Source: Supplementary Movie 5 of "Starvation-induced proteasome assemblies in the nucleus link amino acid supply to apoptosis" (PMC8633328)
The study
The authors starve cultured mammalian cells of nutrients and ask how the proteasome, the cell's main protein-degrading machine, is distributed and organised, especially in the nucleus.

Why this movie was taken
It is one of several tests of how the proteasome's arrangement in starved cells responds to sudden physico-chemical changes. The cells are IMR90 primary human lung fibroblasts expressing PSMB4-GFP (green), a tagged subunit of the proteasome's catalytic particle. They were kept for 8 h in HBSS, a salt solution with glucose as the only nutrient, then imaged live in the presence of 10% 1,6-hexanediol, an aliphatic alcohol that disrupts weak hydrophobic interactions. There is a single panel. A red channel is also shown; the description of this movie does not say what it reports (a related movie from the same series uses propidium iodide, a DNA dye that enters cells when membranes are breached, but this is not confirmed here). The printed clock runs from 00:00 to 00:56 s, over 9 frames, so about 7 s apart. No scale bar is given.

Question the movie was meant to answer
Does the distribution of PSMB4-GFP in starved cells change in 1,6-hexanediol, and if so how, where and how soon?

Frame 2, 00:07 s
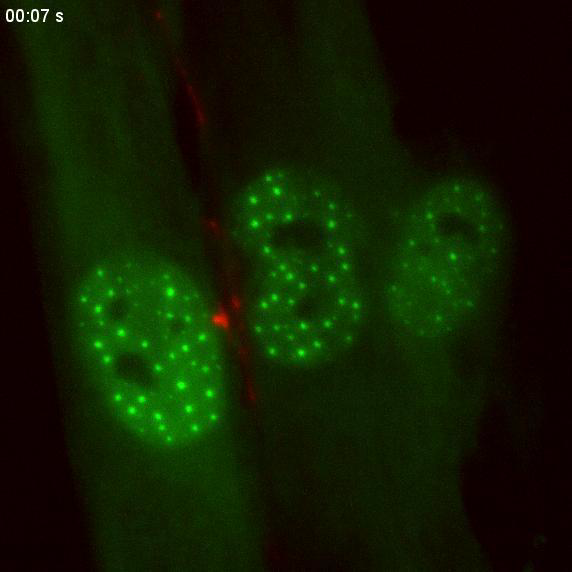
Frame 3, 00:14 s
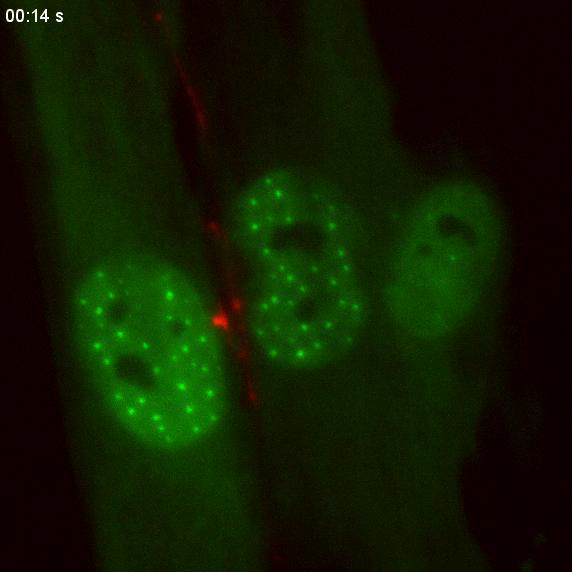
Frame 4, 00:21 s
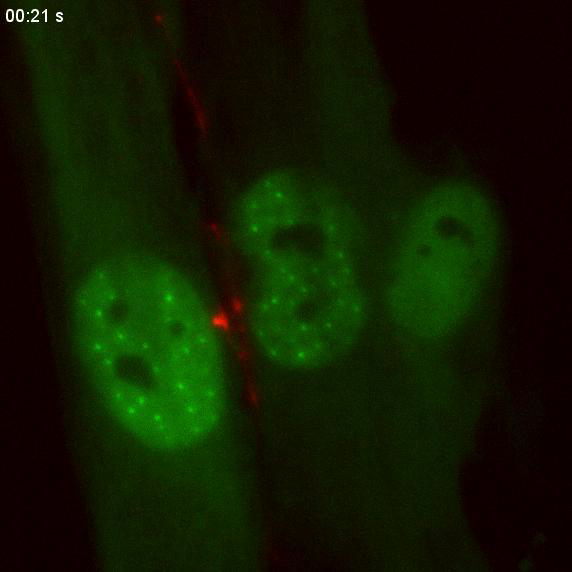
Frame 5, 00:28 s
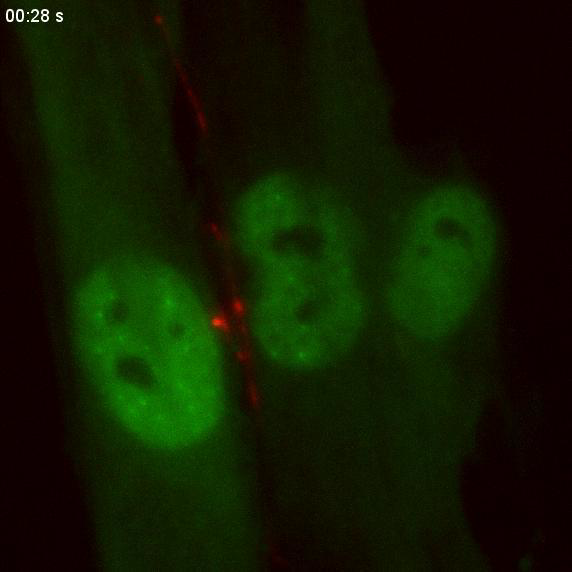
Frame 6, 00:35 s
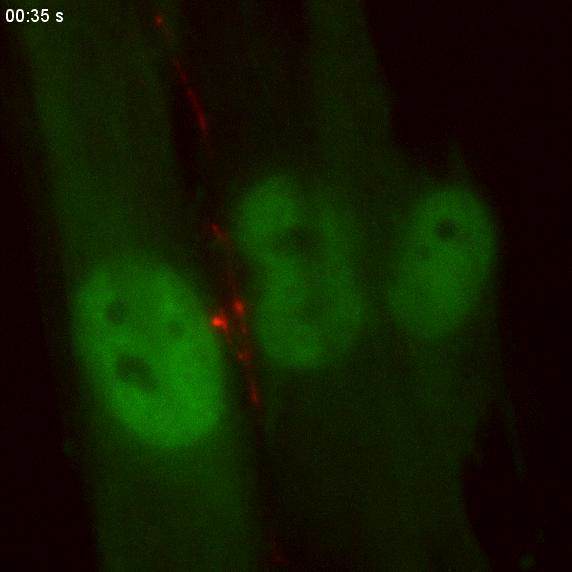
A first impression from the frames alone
Starvation-associated proteasome foci dissolve in place after a short lag, without merging, and do not re-form. Nearly every focus is still present at 7 s. Foci then dim at fixed positions and are gone by about 42 s, while the diffuse nucleoplasmic PSMB4 holds steady or brightens slightly and the cytoplasm does not gain. The frames show no fusion, drift or coarsening. Inference: weak hexanediol-sensitive contacts hold the foci, which release proteasomes into the nucleoplasm, and the lag followed by fast loss fits a rising dose crossing a threshold. Established knowledge: hexanediol at this dose also affects chromatin and membranes, so an indirect cause remains possible, and dissolution alone does not prove a liquid state.

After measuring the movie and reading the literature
Hexanediol melts starvation proteasome spots in place
In the three starved fibroblast nuclei of this movie, bright proteasome spots fade within seconds in 10% hexanediol, in two nuclei clearly at fixed positions and apparently into the surrounding nucleus, a dissolution the paper already reports.

Starved fibroblasts gather proteasomes into dozens of bright nuclear spots. In this movie the spots vanish in 3 of 3 nuclei in 10% 1,6-hexanediol. In the left and middle nuclei, median contrast falls to 52% at 14 s, about 25% at 21 s and about 10% at 28 s, and no clear spot remains at 35 s. In these two nuclei, spots that can be followed sit within about 1 pixel of their old place at 14 s, with neighbours about 16 pixels apart.

Four parts of the reading must be narrowed. The lag is not measurable: both channel backgrounds step between 0 and 7 s, so the first frame probably precedes the solution or a display change. The nuclei are not alike: the dim right one drops from 19 to 2 clear spots between 7 and 14 s, too fast to test position. The lack of merging says little: 0 of 105 spots brightened, and the same test does detect a merger in Movie 3, but at the paper's rate (Fig. 5f) I would expect about 0.1 mergers in this time. And 'do not re-form' covers only 21-35 s without washout; after hypotonic loss spots do return.

The diffuse nuclear signal holds or rises slightly while the surrounding cytoplasm dims. Whole-nucleus brightness falls by up to 9%, about as background does, so retention is approximate in this single, display-scaled plane.

Artefact is unlikely. One nucleus clears while two others keep about 30 spots in the same frame, and a Triton-movie nucleus keeps 30 of 39 spots at 56 s. The cells shown at 1-5% keep spots at 120 s. Red signal does not rise in nuclei by 56 s, although the paper's own 10% cell is red inside at 120 s.

The cause is untested. Weakened contacts are plausible, but hypotonic buffer gives the same outcome, the right nucleus shrinks and its nucleolus rounds up, and hexanediol condenses chromatin (PMC7898662). Vehicle, 2,5-hexanediol and washout tests are absent.

The source paper (PMC8633328) states and shows this dissolution with a dose series in Fig. 6b and Movie 5. What I did not find in print is ordering: brighter spots keep more at 14 s in 2 of 3 nuclei, and the dim nucleus clears first. The spot rule fails in the right nucleus and in Movie 6, and only one dim nucleus was seen here, so this is a weak lead. The main finding is real and already published.

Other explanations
1. Indirect solvent, osmotic, chromatin or enzyme effect: about 35%. For: right-nucleus shrinkage and nucleolar rounding (1 of 3 nuclei), published side effects. Against: hyperosmotic stress makes proteasome foci (PMC8467775), though over hours and by other routes.
2. Membrane leakage first: under 10%. For: the Fig. 6b 10% cell is red inside at 120 s, contrary to the authors' statement in review that integrity is kept during imaging. Against: no red rise here by 56 s; red display is clipped, so weak entry could be missed.
3. Focus, bleaching or rescaling: about 3%. For: middle nucleus blurs at 35 s; slow dimming of cytoplasm; step at 7 s. Against: foci nearly gone at 28 s, before the blur; right clears while left and middle keep 29 and 30 foci in the same frame; Movie 4 upper-right nucleus has 39 foci at 0 s and 30 at 56 s.
4. Export: under 5%; ring falls and nucleoplasm does not.

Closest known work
Nearest: PMC8633328 (opened, source), the same movie, dose series and conclusion; left over are only per-focus kinetics and ordering. Next: PMC7898662 (opened): 2.5-10% hexanediol removes Cajal bodies, MED14 and RPB1 foci in human cells and condenses chromatin; same kind of effect, other bodies, counts per cell in passages read. PMC8467775 (opened): hyperosmotic nuclear proteasome foci disperse in isotonic medium; no hexanediol passage returned. PMC11920827 (opened): yeast cytoplasmic proteasome condensates dissolve on glucose while moving at the nuclear edge. PMC13465156 (opened, review): SIPAN dissolve on nutrient return. PMC7948595, PMC8369800, PMC12084347: abstracts only.

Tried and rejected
Lag plus dose threshold: frame 1 differs in both channel backgrounds. Absence of fusion as evidence: test works on Movie 3, but too few events expected in 28 s. Low DoG thresholds: detect rims and noise. Dissolution front within a nucleus: no significant x, y or edge dependence. Radial-gradient nuclear area: failed, locks on foci and nucleoli. Half-max right-nucleus area includes cytoplasm, not used. Universal focus-size rule: fails in Movie 6 and in the right nucleus. Re-formation: untestable.

